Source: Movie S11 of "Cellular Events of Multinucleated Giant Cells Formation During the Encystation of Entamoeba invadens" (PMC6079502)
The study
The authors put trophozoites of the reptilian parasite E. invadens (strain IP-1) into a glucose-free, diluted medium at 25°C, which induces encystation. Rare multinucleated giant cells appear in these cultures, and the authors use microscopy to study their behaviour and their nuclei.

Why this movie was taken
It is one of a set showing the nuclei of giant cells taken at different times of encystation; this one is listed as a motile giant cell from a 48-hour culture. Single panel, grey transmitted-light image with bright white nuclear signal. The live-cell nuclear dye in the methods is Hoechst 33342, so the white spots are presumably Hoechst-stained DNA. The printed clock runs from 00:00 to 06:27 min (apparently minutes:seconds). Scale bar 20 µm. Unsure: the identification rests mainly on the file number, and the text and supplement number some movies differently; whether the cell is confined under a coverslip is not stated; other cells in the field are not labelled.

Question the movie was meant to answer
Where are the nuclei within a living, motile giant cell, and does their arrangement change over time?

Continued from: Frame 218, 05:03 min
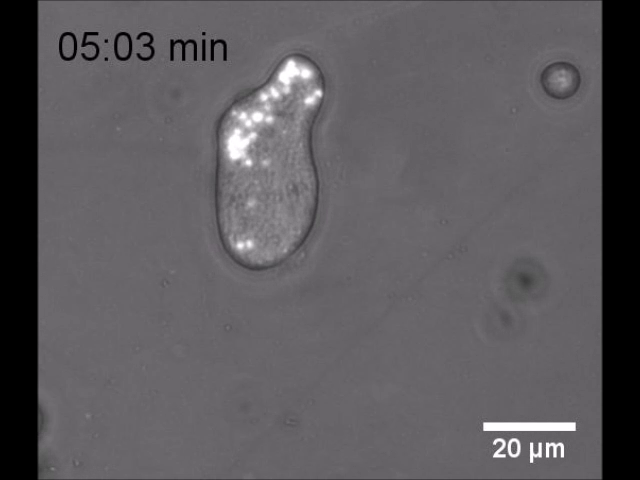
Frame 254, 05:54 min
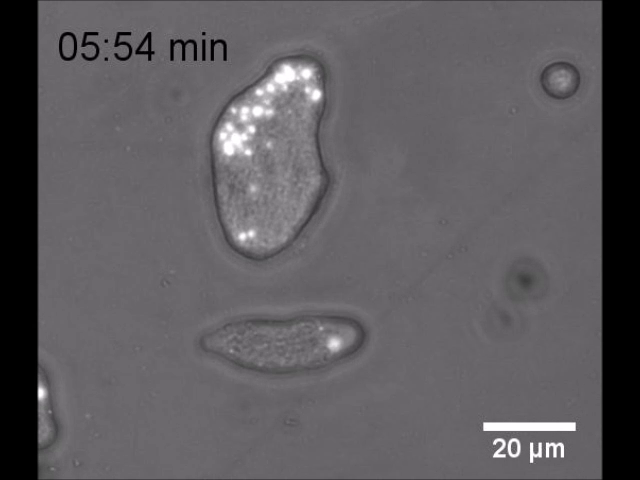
The giant cell has nearly stopped advancing, yet its cortex still gives way locally: at 05:42 a small bulge opens on the nucleus-free opposite flank. It appears within one 3 s step as a dark, granule-free cap, with the line of the old margin still visible beneath it, and stands about 2 µm high by 05:48. Granular cytoplasm then fills it, leaving a pointed corner and a clear strip along the flank behind it by 05:54. This is the form expected of a bleb, in which membrane lifts off the cortex before cytoplasm follows, though neither layer is labelled. The bleb draws no large stream. Over 51 s the finger tip gains nothing, the rear draws in about 2 µm and the flank beside the cluster creeps out about 1 µm.

Nuclei slow with the cell: the cluster shifts 1-2 µm and the rearmost pair about 2 µm, with the rear. Two faint mid-body nuclei still move 3-4 µm, so weak interior flow persists. From about 05:36 the cluster loosens into separate spots, though focus may contribute; its packing is again temporary.

An elongated amoeba with one bright nucleus crosses below at roughly 1.3 µm/s without touching the giant, so the stall is not shared by every cell here. Its nucleus has no fixed place either: it closes from about 15 to 4 µm behind the tip by 05:30, then lags at 8-11 µm.

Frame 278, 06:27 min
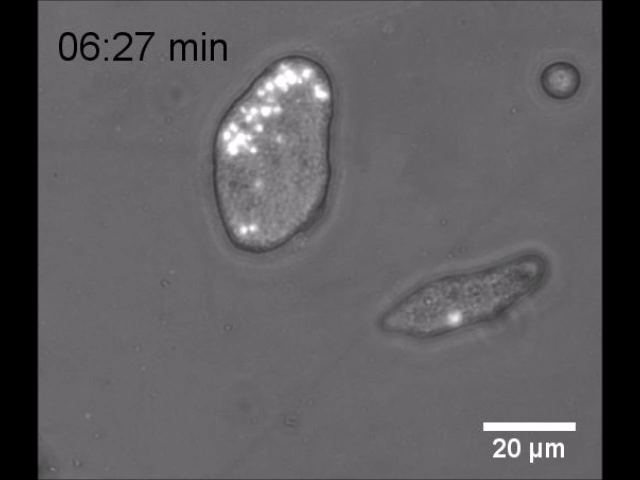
The giant cell smooths into an oval about 46 µm by 28 µm without opening a lasting outlet. The corner left by the bleb rounds off, and from about 06:12 the hollow flank between finger and corner swells out by about 3 µm. At 06:18-06:21 a second dark, granule-free strip lifts off the rear flank, again with the old margin line visible inside it, and it is still unfilled at 06:27; it is probably another bleb. The finger tip stays put and the rear draws in about 2 µm, which may help fill the hollow. The cell is not shrinking, however: its projected area grows slightly here and is now about a fifth larger than at the start, far more than the small focus change seen in the resting round cell. It has probably flattened as it slowed, although depth is not measured.

The giant's nuclei shift at most about 3 µm, mostly toward that flank. They remain an arc along one side and the front, with the opposite side nearly empty, so this uneven layout has lasted the stall.

The elongated amoeba still crawls at about 1.2 µm/s, but after 06:09 its single nucleus falls from about 9 to 23 µm behind the tip, moving even slower than its tail. It probably slipped into slower cytoplasm at the side. The cell's tip also reaches a dark body, perhaps only covering it.

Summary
The giant cell works as one fluid compartment inside a contractile cortex. Cytoplasm moves toward whichever margin yields, probably driven by actin and myosin, which are unlabelled here; in *E. histolytica* pressure gradients do fill such protrusions (PMC11302856). The cell crawled by opening outlets in turn: two lobes merged by 00:33, a finger formed by 00:45, and a lobe beside the nuclear cluster replaced it by 00:57. Further outlets opened by 01:33. The cell turned about a right angle by 02:21, then shifted its advance to a former side hump by 03:15-03:27. Old outlets were absorbed or retracted, while the rear mostly kept drawing in. Nuclei sped up toward open outlets and lagged in stalled ones, as expected for passengers in uneven flow. After about 05:03 the advance faded, from mostly 0.2-0.4 µm/s at the cell's centre to about 0.03 µm/s, yet granule-free bulges that look like blebs still opened at 05:42 and about 06:21. By 06:27 the cell was a smooth oval some 58 µm from its start, with a projected area about a fifth larger, so it had probably flattened. It showed no sign of a wall, and its pause is too short to call the start of encystation.

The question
The movie answers this partly. The position of the nuclei is clear in projection: they are unevenly spread, in clusters and loose strings often close to the margin or the advancing front, with large areas of cytoplasm nearly empty. Their arrangement clearly changes within seconds to minutes. They lie in a marginal cluster and a looser group at 00:00, a dense clump in the new lobe at 00:57, separate groups in two lobes and the body at 02:21, a cap at the tip with groups behind at 03:27, and a one-sided arc with a rear pair at 06:27. The 72-hour giant cell in the companion Movie S12 differs: its nuclei stay in one tight aggregate for about 5 minutes while the cell moves and changes shape. Dispersal is therefore not an inevitable result of crawling, although one cell per time point cannot show a trend. Depth, exact number (at least 28 separable spots) and the cause of movement remain unresolved, because this is one focal view, spots overlap and cytoskeleton is unlabelled.

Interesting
1. Nuclei gather into tight balls, then unfold and split (01:18-02:00, 02:21-02:51), and a pair leaves the first cluster by 00:24. Converging flow or weak, breakable links could do this. The rearrangement is clear, the cause uncertain. The lasting aggregate in Movie S12 suggests that links between nuclei may be stronger in some giant cells. Tracking nuclei and cytoplasmic granules together in 3D, with and without actin inhibitors, would separate the explanations.

2. The nuclei remain one-sided during the stall (05:54-06:27), leaving the opposite cytoplasm almost empty. Slow mixing may preserve the last flow pattern, or something may hold the nuclei there. I am fairly sure of the layout, but not its cause. Longer 3D imaging would show whether it relaxes, and granule tracking would show how fast the cytoplasm mixes.

3. The single nucleus of the elongated amoeba is broader (about 2.4 µm at half brightness) than most separable spots in the giant (about 1.7 µm, some 1.3 µm), although the giant's spots are often saturated, which should exaggerate their width. The giant also holds at least 28 spots in a footprint only about 2.4 times larger. Its nuclei may therefore be smaller and more compact, perhaps with less DNA. That would fit *E. invadens*, whose nuclear DNA content rises about 40-fold when trophozoites emerge from cysts (PMC2500184). The size difference is moderately sure, the DNA content is not. Unsaturated z-stacks with integrated Hoechst intensity, plus a nuclear-envelope marker, would test it.

